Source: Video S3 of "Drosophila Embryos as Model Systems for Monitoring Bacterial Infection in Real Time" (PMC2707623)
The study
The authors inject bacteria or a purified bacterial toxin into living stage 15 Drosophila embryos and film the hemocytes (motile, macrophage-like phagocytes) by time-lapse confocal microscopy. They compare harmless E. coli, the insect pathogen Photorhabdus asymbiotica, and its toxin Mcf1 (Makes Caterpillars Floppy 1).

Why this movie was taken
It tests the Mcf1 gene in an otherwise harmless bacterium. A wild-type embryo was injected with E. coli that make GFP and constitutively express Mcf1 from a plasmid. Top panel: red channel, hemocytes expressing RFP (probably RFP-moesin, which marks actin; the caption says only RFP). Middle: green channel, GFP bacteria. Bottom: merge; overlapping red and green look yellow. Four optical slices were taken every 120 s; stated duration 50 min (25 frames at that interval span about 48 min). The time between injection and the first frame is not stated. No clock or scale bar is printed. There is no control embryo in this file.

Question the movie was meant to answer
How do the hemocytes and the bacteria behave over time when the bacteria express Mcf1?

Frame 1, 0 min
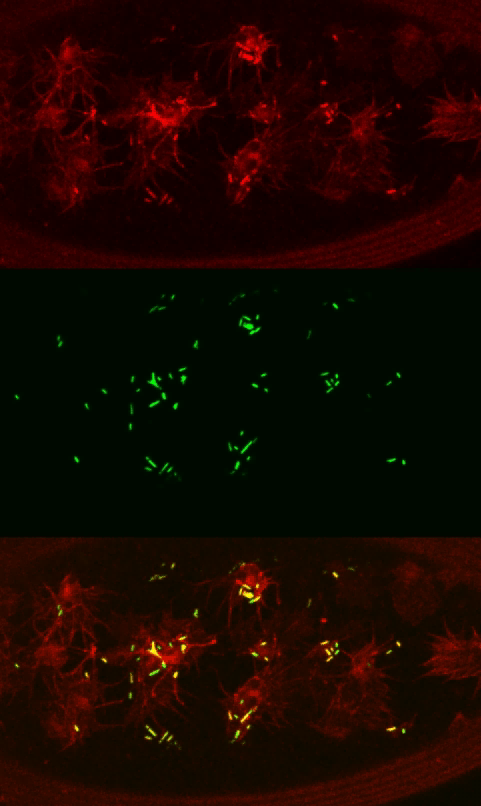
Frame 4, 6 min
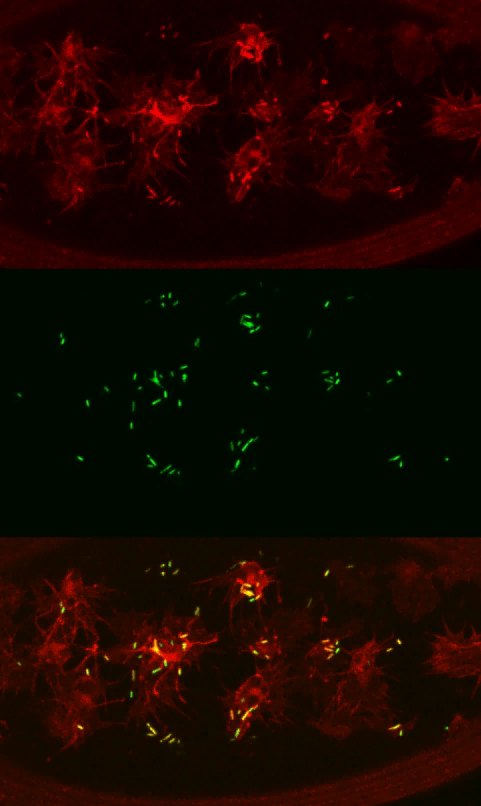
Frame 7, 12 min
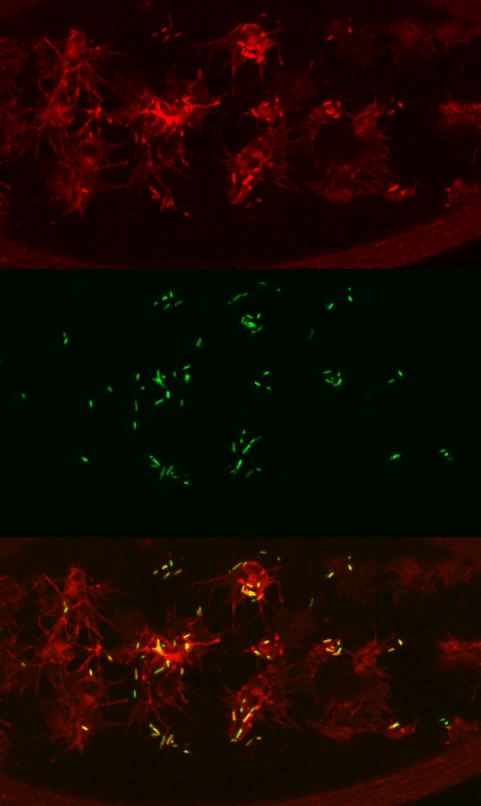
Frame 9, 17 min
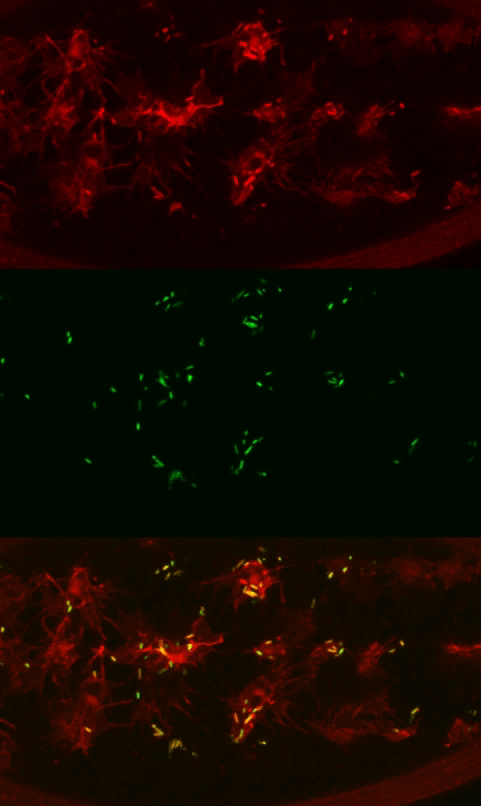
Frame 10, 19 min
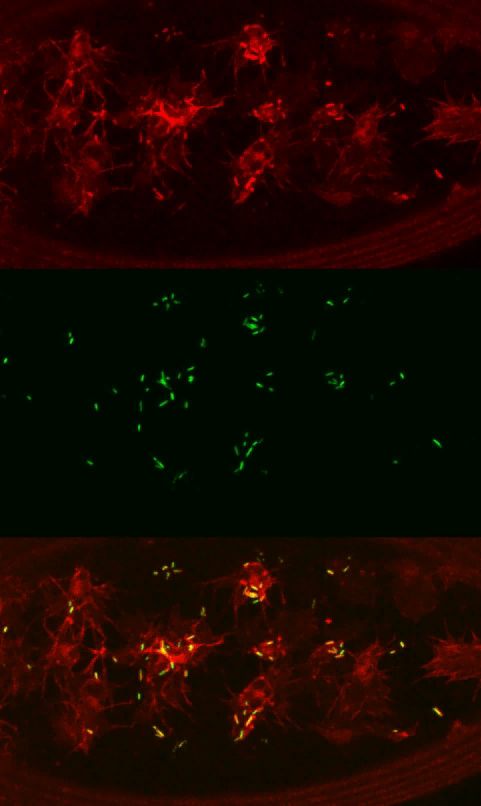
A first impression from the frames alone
Hemocytes with almost no visible bacteria are as stalled as heavily loaded ones. Seen: rods are very unevenly shared. The large branched cell, the compact upper cell and the lower rod-laden cell carry most of them, while the far-end spread cell, the spiky far-end cell and most near-end cells carry few or none. None of these cells crawls, and whenever the far-end cells return to focus (19, 25, 33, 44 min) they show much the same outline. Inference: if Mcf1 acted only from a bacterium touching or inside a cell, rod-poor hemocytes should still patrol. Their stall suggests that toxin reaches cells through the body fluid, by lysis, leakage or vesicles, or that it was acquired from bacteria no longer in the slices. A general injection or imaging effect would also be uniform, though the notes report motile hemocytes in the companion BSA and E. coli embryos.

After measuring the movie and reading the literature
Blood cells with few visible bacteria freeze too
In one fly embryo injected with bacteria making the toxin Mcf1, all six blood-cell areas showing no or only a few bacteria stayed nearly as still as the five others, but only one was without visible bacteria in every frame, so a toxin spreading through body fluid is likely but untested.

What could not be tested comes first. Whether E. coli released toxin in this embryo, and whether rod-poor cells had touched bacteria, cannot be settled from these files. That needs full-depth stacks, cell-free filtrate and a documented vector-only embryo.

Hemocytes at this stage normally crawl and ruffle. In this embryo, injected with E. coli making Mcf1, none of eleven cell windows does. The question is whether those with few bacteria are spared. In 6 of 6 they are not.

The load is very uneven: about eleven bacteria in a branched cell, about six in each of two neighbours, and usually one to three in rod-poor cells. The first reader overstated 'none'. Only one window, a spiky far cell cut by the frame edge, stays free of green signal in all 25 frames. The green panel is clipped to a flat floor and only four slices were taken, so this means none displayed.

The stillness is real as a group result. Rod-poor windows keep their shape, 0.89-0.98 between matched-focus frames, against at most 0.38 at wrong positions. All cells shift in one smooth pattern, like passengers. Two results count against exact equality: similarity rises with load, and the spiky cell scores among the lowest. Load is tied to position in the field, so this cannot be resolved. Single regions of a motile embryo can also reach 0.89.

In both plain E. coli embryos, rod-free regions change shape about as much as rod-bearing ones. Lacking bacteria does not make a cell still. One Photorhabdus embryo repeats the pattern, with few visible rods and frozen rod-free regions. Purified Mcf1 freezes cells with no bacteria, and half the dose does so partly.

Free toxin in the body fluid is the simplest cause, about 55% likely. The paper nearly supplies it: purified toxin suffices, internalisation is needed, and labelled toxin is seen in and outside hemocytes. It does not compare freezing with load, and Figure 3A is cropped to the rod-rich middle. Release is inferred. In caterpillars, whole cells and lysates of an mcf-carrying E. coli clone killed but culture supernatant did not, favouring lysis over secretion; the inoculum here was a washed stationary-phase culture.

Unseen bacteria are the main rival, then brief contact: loose rods cross the field and time since injection is unstated.

Verdict: the pattern is there in one embryo, with one truly empty cell. It is largely expected from the purified-toxin result; the per-cell comparison is the only new part.

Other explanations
1. Rod-poor cells have their own bacteria, unseen: out of the slices, below the clipped green floor, or digested. About 25%. For: 5 of 6 rod-poor windows show a rod in, beside or later in them; four slices only. Against: the far spiky window never rises above the green floor in 25 frames, but it is cut off and depth is limited.
2. Brief contact with passing bacteria, then a lasting freeze. About 12%. For: rods near the far cells change position; the paper says bacteria are washed over the cells. Against: no contact with the spiky cell is seen in 50 min; the time before frame 1 is unknown.
3. Injection damage, dying embryo or imaging effect. About 6%. For: no sham embryo in this file. Against: E. coli and BSA embryos move. The Methods list an E. coli GFP pUC-18 vector strain, but S2 does not name its plasmid.
4. Apparent stillness from low contrast or focus. About 2%. Against: matched-focus NCC at least 0.89, null at most 0.38; contrast does not predict NCC (rho 0.01). For: individual tiles of a motile embryo can reach 0.89.

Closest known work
Nearest: PMC2707623 (source, opened): same movie, whole-population freeze, purified toxin sufficient. Left as new: only the per-cell comparison, 6 rod-poor windows in one embryo.
PMC4113739 (opened, passages): E. coli carrying mcf; whole cells and lysate fractions kill caterpillars, supernatant does not significantly. Differs: larval mortality, no hemocyte imaging.
PMC6748792 (opened, passages): Photorhabdus virulence cassettes act at a distance on the cytoskeleton. Same idea, different toxin system.
PMC10716152 (opened, passages): Mcf1 structure, putative receptor-binding and translocation domains, activation by host Arf3. Fits a toxin that enters cells itself; no hemocyte freezing found in those passages.
PMC3153242 (opened, passages): review stating that toxin secretion mechanisms are not fully elucidated.
PMC2770062 and PMC8262896 (search results only): vesicle-borne toxins of other bacteria.

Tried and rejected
Load-dependent freezing: NCC correlates with load (rho 0.84), but both follow distance from field centre, so it is neither accepted nor excluded. Rod-free tiles inside S3: only 2-3 qualified and none at 40 min, so whole-cell windows were used. First per-cell pass clipped displacement at 8 px and was repeated with a wider search. S4 at 40 min fell to 0.81 with a narrow search and rose to 0.91 with a wider one. In S2 right at 36 min rod-bearing tiles score lower (0.70) than rod-free (0.85), the opposite direction to S3. S1 rod-bearing and rod-free tiles reach 0.60 and 0.54 at 40 min. Contrast and focus change did not explain NCC. NCC is not calibrated between movies (different zoom; S5 interval unknown). The last overlay failed to draw; its numbers printed first.

